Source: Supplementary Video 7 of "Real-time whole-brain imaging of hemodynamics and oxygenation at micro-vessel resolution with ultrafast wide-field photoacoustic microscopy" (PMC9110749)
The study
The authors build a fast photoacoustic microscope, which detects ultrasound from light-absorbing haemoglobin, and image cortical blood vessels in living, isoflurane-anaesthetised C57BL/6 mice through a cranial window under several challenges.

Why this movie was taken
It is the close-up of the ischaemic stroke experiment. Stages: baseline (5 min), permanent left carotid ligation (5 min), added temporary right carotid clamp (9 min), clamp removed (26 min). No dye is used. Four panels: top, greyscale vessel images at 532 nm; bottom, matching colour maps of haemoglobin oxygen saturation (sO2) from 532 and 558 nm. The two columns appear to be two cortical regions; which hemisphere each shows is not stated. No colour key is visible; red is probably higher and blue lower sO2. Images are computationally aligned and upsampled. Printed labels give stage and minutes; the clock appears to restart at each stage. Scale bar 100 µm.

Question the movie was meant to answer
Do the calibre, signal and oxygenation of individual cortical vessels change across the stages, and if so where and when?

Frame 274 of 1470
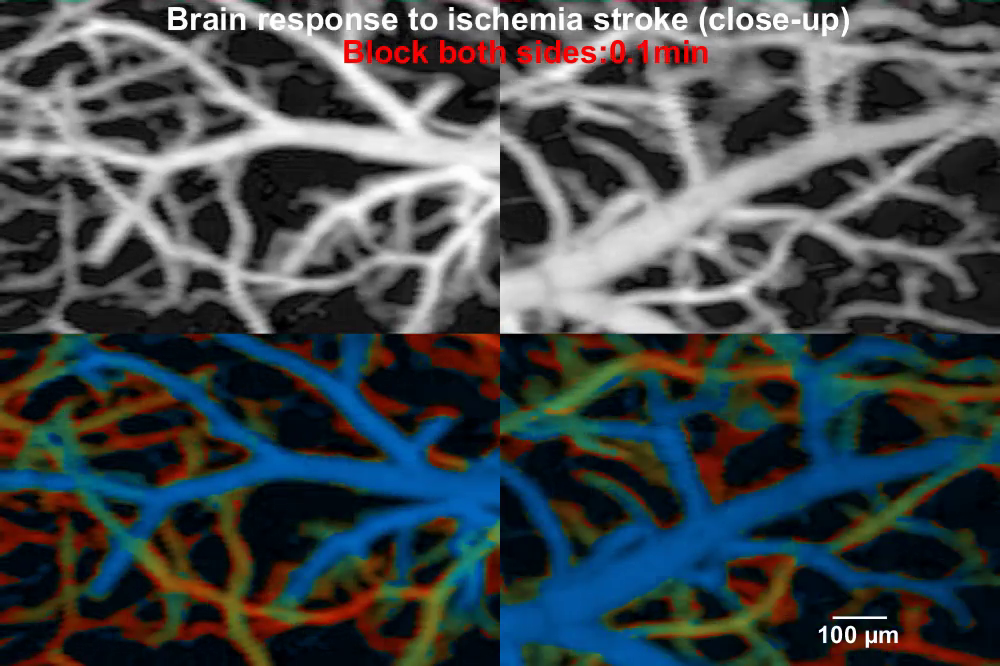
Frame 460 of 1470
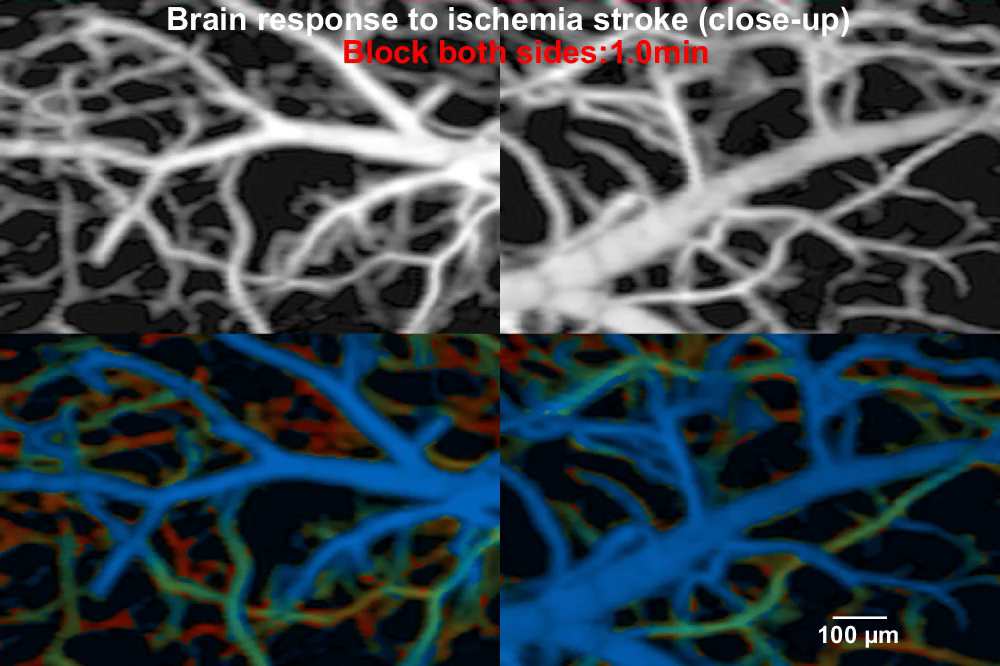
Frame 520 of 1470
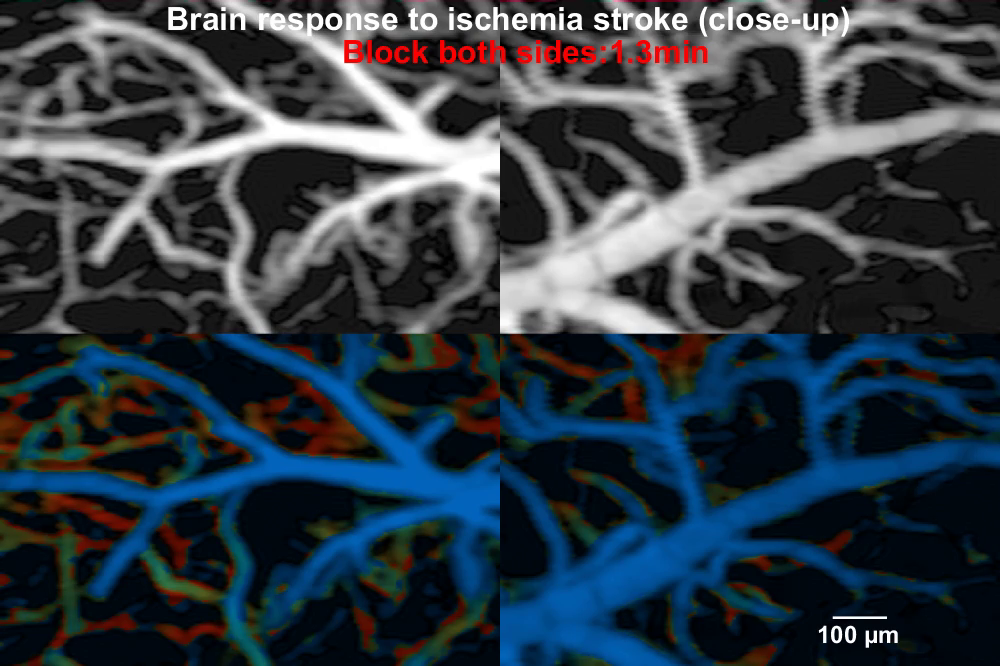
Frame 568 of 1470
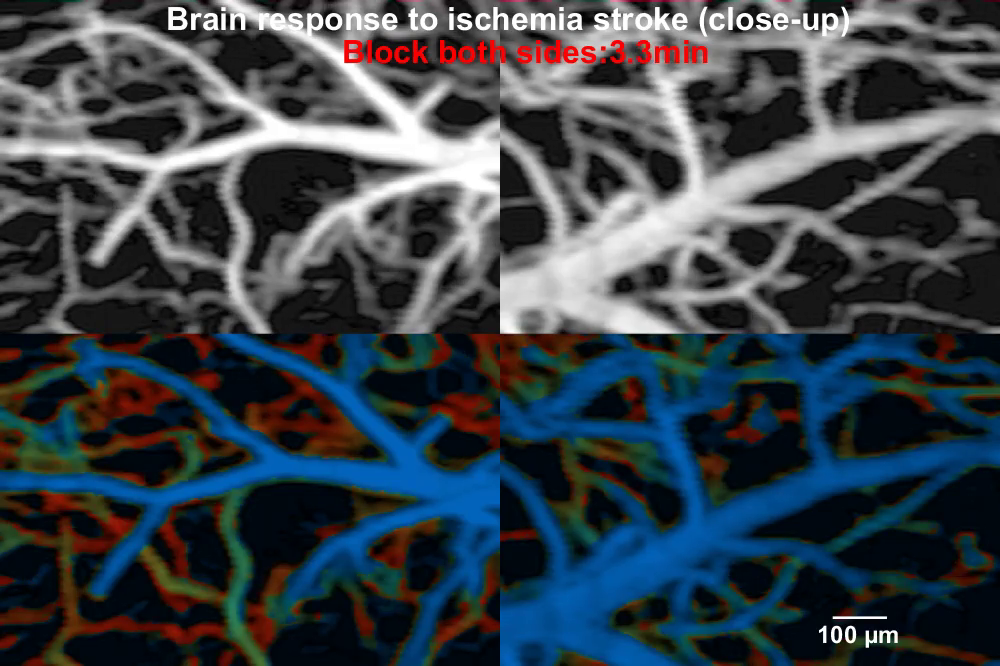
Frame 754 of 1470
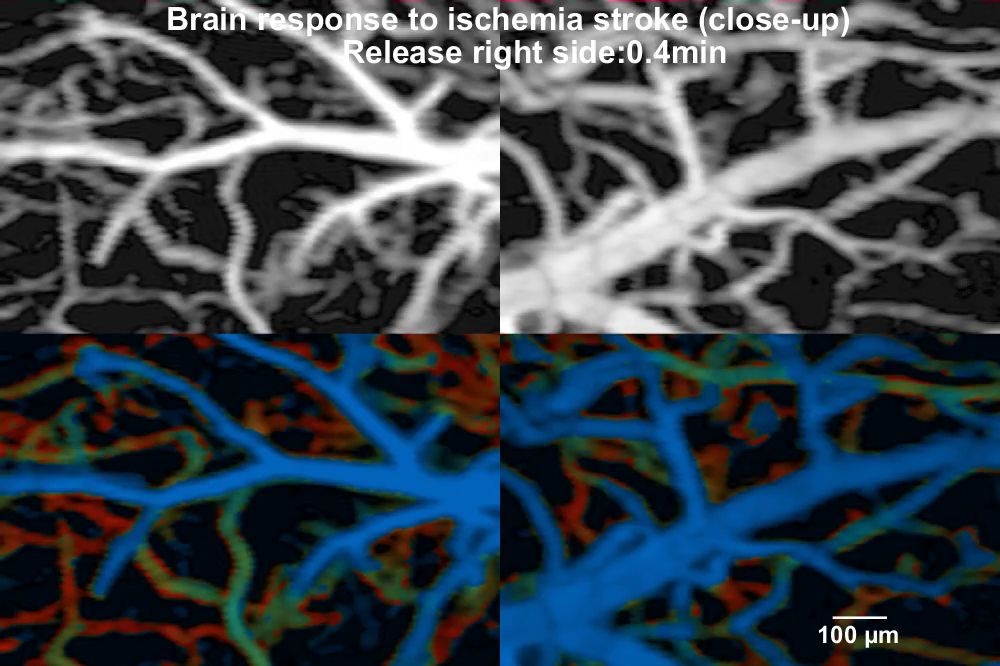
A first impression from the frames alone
Arterioles in both regions close within seconds of each other about a minute after bilateral block, then mostly reopen with the clamps still on. Seen: the vessels stay filled for about 1 min, lose their blood column at about 1.1-1.3 min while neighbouring veins keep calibre and signal, and largely return by 1.9-3.3 min. Inference: a passive pressure fall should act at clamping and persist, so a delayed, reversible closure suggests active constriction, perhaps from an early terminal-type depolarisation in both hemispheres, or pressure crossing a critical closing threshold. This event is not labelled as an SD, although it resembles the labelled SD closures.

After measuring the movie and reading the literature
Arteries briefly empty a minute after bilateral clamping
In one mouse, about a minute after both neck arteries were blocked, many small artery-like vessels over both brain hemispheres faded in an orderly sweep lasting roughly half a minute and then partly or mostly refilled while the clamps stayed on; the cause was not recorded.

What is missing comes first. Nobody recorded electrical potential, potassium or blood pressure for this event, and Fig. S9, which plots vessel area through the experiment, could not be opened. The cause is therefore inferred, from one mouse.

The event itself is real. When both carotids were closed, small artery-like vessels stayed visible for about a minute, then faded. In 5 of 5 chosen segments signal fell to 14-30% and was back to 52-78% by 3.3 min, with clamps still on, while two vein trunks never dimmed. Those segments were picked because they faded, so I sorted all bright pixels by their colour before clamping: 28% of the reddest fifth faded, against 1% of the bluest. Most red pixels did not fade that far, so this is many arteriole-like vessels, not all. The whole-cortex movie of the same mouse shows it too.

It is a sweep rather than one moment. Left segments (n=53) fade from lateral to medial; right segments (n=49) from anterior-central to posterior, both beyond 5000 shuffles. All 49 right segments follow the left median, by 7.6 s in median, though that is only two or three true volumes. Right onset does not increase away from the midline, so one front crossing over is unlikely. Refilling is uneven: 40 of 102 segments dip again at frame 550, and 20 of 102 remain below 60% at frame 680.

The best reading is an early ischaemic depolarisation with arteries constricting behind it. The nearest paper opened, in rats, finds one such depolarisation after bilateral occlusion, then a flow drop. Several results speak against it: apparent speed is 12 and 21 mm/min against 3.7-3.9 for labelled waves in this brain, closure is longer, and onset is earlier than in rats. A passing pressure fall is a serious rival, since the ligated side went first. Absence of closures in the hypoxia and SNP movies is mild evidence only, because the screen responds weakly to small waves and SNP dilates arteries.

The paper's text describes five later left-sided waves but not this event, although Movie 6's area curve contains the dip. I rate it a new case of a known kind. DC potential on both sides with arterial pressure, and raw volumes from the other animals, would decide.

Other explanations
1. Passive emptying by a brief pressure fall or critical closing, refilled by pressure rise or collaterals: about 0.33. For: ligated side first and right posterior last also fits graded perfusion; fast; re-dips could be pressure swings; no pressure trace. Against: stable first minute, graded order. SNP lowered pressure to 30 mmHg in separate recordings without closures in the SNP movie, but SNP dilates vessels and carotids were open, so this is weak. A passive anoxic fall in rats was simultaneous over the field. 
2. Swelling or raised pressure compressing arteries: about 0.06. Vein trunks stayed filled, though tributaries narrowed a little. 
3. Focus, registration, interpolation or display: about 0.03. Trunks steady, dependence on vessel colour, both movies agree; timing is softened by interpolation. 
4. Deoxygenation changing 532 nm absorption: about 0.03. Blue veins keep signal and vessels refill while still blue.

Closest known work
PMC9259535 (Menyhart 2021), opened, nearest. Same: bilateral carotid occlusion under isoflurane evokes one ischaemic SD (155 s) and a transient flow drop read as spreading ischaemia. Differs: old rats, electrodes and flow, no single-vessel or two-hemisphere map. Left as new: the vessel-level bilateral order of fading and refilling in a mouse. 
PMC9110749 (source), opened: later labelled SD closures, left only. 
PMC3137632, opened in passages: SD within minutes of focal stroke; no artery map. 
PMC7375109 (Mestre 2020): tried, not available, recalled lead only; it may hold SD-linked artery constriction after stroke. 
PMC5622169, search opening only: rat pial vessels in 30 min bilateral occlusion.

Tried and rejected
Closure 'within seconds' everywhere: replaced by a sweep with the left leading by 7.6 s. First onset map used a loose mask mixing in later minima (R2 0.26 and 0.11); redone with bright, strongly fading segments with onset before 100 s, a selection that raises R2. Smooth, full reopening: rejected by re-dips and unrecovered segments. Focus or global dimming: rejected from vein trunks and colour sorting. sO2 colour over time was too erratic to use. Right-hemisphere pixels in the labelled-SD controls (62 and 359) had no matching wave and were treated as noise. Eight searches found no vessel-level bilateral map; search depth is limited.

